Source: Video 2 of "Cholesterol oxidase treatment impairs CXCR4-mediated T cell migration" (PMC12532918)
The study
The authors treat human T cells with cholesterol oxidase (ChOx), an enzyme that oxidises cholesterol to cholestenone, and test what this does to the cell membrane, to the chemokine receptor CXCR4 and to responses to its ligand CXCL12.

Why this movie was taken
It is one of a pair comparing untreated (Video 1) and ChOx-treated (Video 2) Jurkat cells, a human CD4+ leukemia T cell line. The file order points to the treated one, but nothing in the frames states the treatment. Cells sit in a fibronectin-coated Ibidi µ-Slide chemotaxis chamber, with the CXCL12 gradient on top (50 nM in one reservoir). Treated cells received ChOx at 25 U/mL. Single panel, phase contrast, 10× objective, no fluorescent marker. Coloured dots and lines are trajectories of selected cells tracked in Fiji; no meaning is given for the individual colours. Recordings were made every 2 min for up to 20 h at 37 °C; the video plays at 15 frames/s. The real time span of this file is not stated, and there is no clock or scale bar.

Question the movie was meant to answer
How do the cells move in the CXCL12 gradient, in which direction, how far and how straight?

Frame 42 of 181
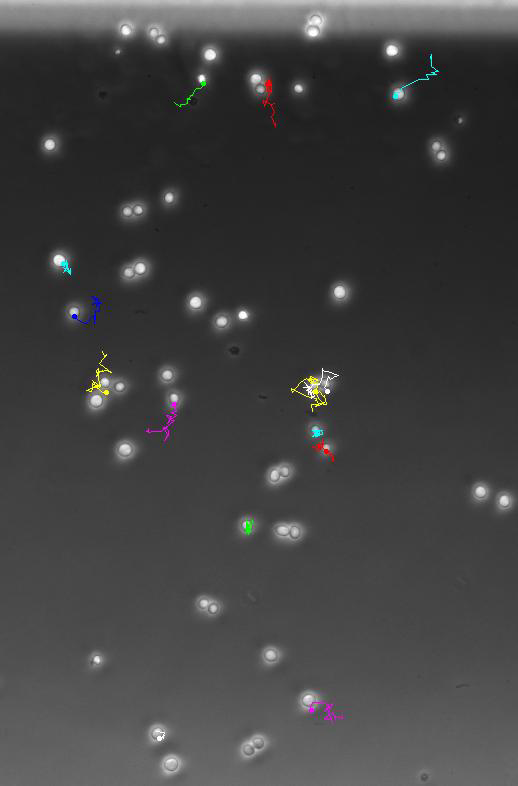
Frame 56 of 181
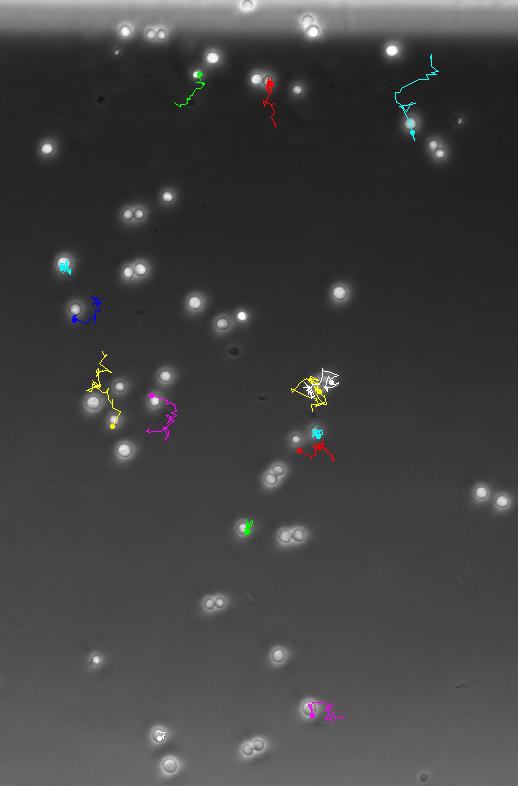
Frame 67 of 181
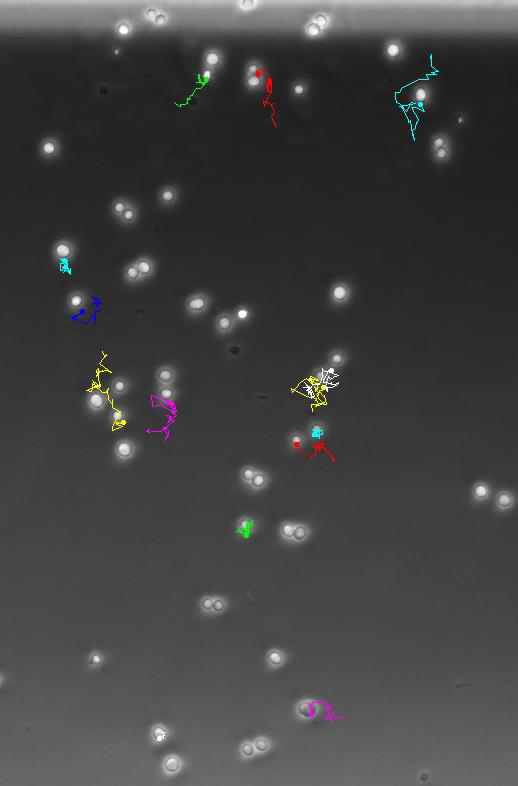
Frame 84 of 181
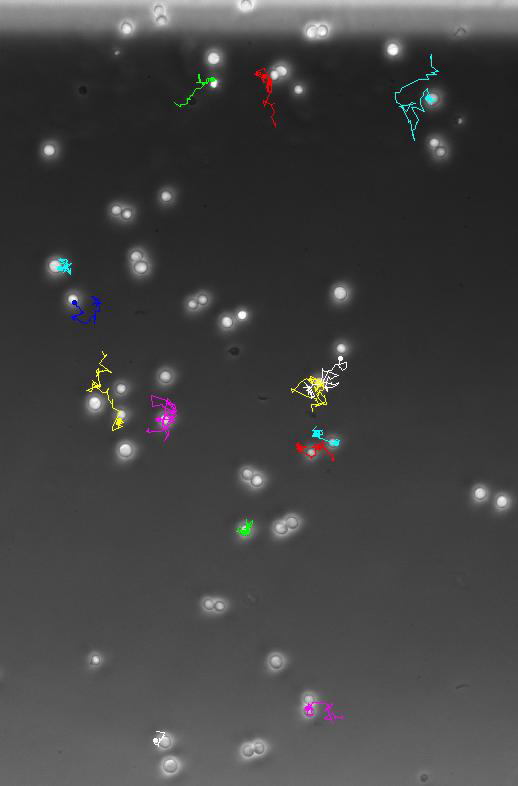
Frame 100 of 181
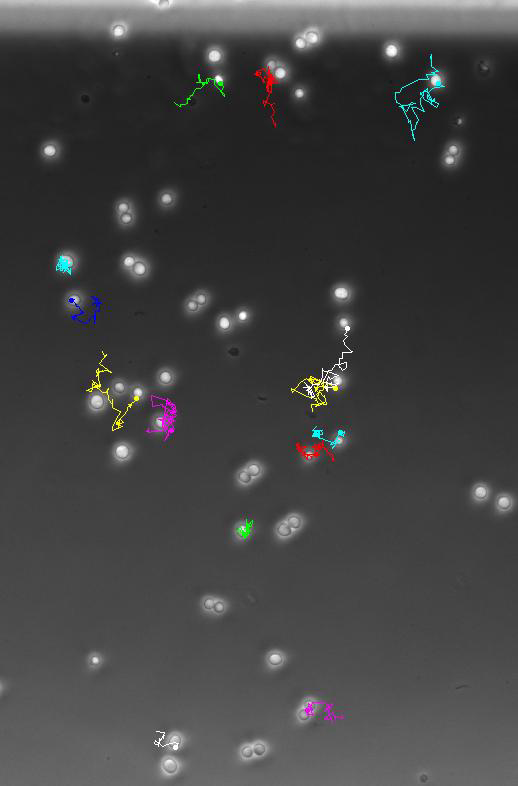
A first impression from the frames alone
A pair formed by encounter lasts about as long as a pair of sisters. Two cells that start apart meet by about frame 42 and still appear joined at frame 181 while pivoting repeatedly, much as the nearby sister pair does. Prolonged pairing therefore does not require an unfinished cytokinetic bridge. This weakens the delayed-abscission idea in the summary and favours general cell-cell adhesion plus low motility. Cholesterol oxidation might alter such adhesion, but this movie cannot test that.

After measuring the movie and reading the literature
T cells that collide can stay stuck together
A leukemia T cell that bumped into a neighbour stayed pressed against it and swivelled around it for the rest of the movie, much as a pair of newly divided sisters nearby did, but 3 of the 7 collisions followed in that movie came apart at least once, so meetings and divisions are not shown to hold equally well.

The tests that would settle the mechanism, blocking adhesion molecules, marking midbodies, and comparing lifetimes of many uncensored pairs, cannot be run on these movies. What can be asked is whether one chance pair of T cells really held as a nearby sister pair did.

It did. In the movie presumed to show cholesterol-oxidase-treated Jurkat cells, a smaller cell closes on its neighbour from 28 to 15 px in three frames, touching at frame 39-40. In all 142 remaining frames both bodies are resolved, 14.6 +/- 0.86 px apart, while the axis swings through 176 degrees. The sister pair above divides at frames 14-17 and stays 12.2 +/- 0.55 px apart to the end. Two sets of merely close neighbours sit at 19-24 px. Drift and repeated frames do not explain this.

Equal duration is not shown. Both pairs outlast the movie. Of 7 encounters followed by eye there, 4 held (two as pairs, two in groups) and 3 broke, one rejoining soon after. Of about 10 sister pairs none broke, though some were born late. Two of 5 doublets of unknown origin also parted. So sisters look, if anything, more reliable than encounters, and the chosen pair is not typical of all.

The interpretation is half right. A lasting pair whose cells were first seen apart shows that a fresh cytokinetic bridge is not required. It does not show that sisters lack one. Cell-cell adhesion is the best explanation for the focal pair. A free walk never kept contact for 142 frames in 20,000 runs, but it used only 36 frames and ignored that the cell was already moving sub-diffusively, so settling in place keeps some weight. A recoiling tether between older sisters also remains possible, since their history is unknown. In the presumed untreated movie, 4 of 4 sister pairs followed stay together and a doublet travels over 100 px as a unit, while 2 of 3 encounters noted came apart. Pairing is therefore not particular to treatment.

The passages read, Fig. 3 and MOESM1 report single-cell tracks and adhesion to fibronectin, not cell-cell contacts; MOESM2 and MOESM3 were not opened. A myeloma line has already been scored for both routes, contact and division, and T cells cluster through LFA-1 and ICAM-1. The observation is real, the inference partly supported, and the biology known.

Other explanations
1) Low motility or settling in place without adhesion: about 13%. For: cells move little and pre-contact motion was sub-diffusive. Against: fixed spacing through a 176-deg swing; simulation, with the caveat above.
2) The focal pair are older sisters on a long thin tether that recoiled at frames 37-40: about 8%. For: distance was 28-36 px beforehand and closed in about 3 frames; the movie does not show their earlier history. Against: unequal size; no tether visible, though 10x could not exclude one.
3) Delayed abscission as an extra hold on sister pairs: not excluded; it concerns sisters and can coexist with adhesion. For: 0 of about 10 sister pairs broke against 3 of 7 encounters; exposure times differ and counts are small. Against: 4 of 4 presumed untreated sister pairs persist too, so it would not be treatment-specific. No midbody can be seen.
4) Overlap, tracking or compression artefact: <2%; both bodies are detected in 142 of 142 frames.

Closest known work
Nearest: PMC11057410 (opened, passages). In INA-6 myeloma cells the authors score these same two routes, attachment after contact and sustained attachment of daughters; cells 'adhered long after cytokinesis', 55 +/- 12% of homotypic interactions at 13-26 h and >75% later. Same: both routes to lasting contacts in a lymphoid line. Differs: plasma-cell line on stromal cells, no cholesterol oxidase; no lifetime comparison in the passages read.
PMC6143661 (opened, passages): LFA-1/ICAM-1-dependent homotypic CD8+ T-cell clusters. Same: T-T adhesion. Differs: activated primary cells, tumours, no sister pairs.
PMC10886500 (abstract opening only): ICAMs in homotypic leukocyte adhesion.
PMC5823655 (abstract opening only): abscission in non-adherent fibroblasts, background for rival 3.
PMC3803108: not available.
Left as new: only the example in Jurkat cells in a CXCL12 chamber; no new principle.

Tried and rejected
Automatic contact census: tracks break in groups and under the overlay, so it served only to find candidates, then judged by eye. One control sister pair 'separated' at frame 175 (46 px): a tracker jump, the frames show it still paired. A supposed control separation at frame 146 was a broken track; the pair moves off together. A survival comparison was not run: sister pairs are all censored and encounters too few. The magenta-tracked cell passing its neighbour at frames 53-84 was not counted, since spacing did not meet the contact rule.

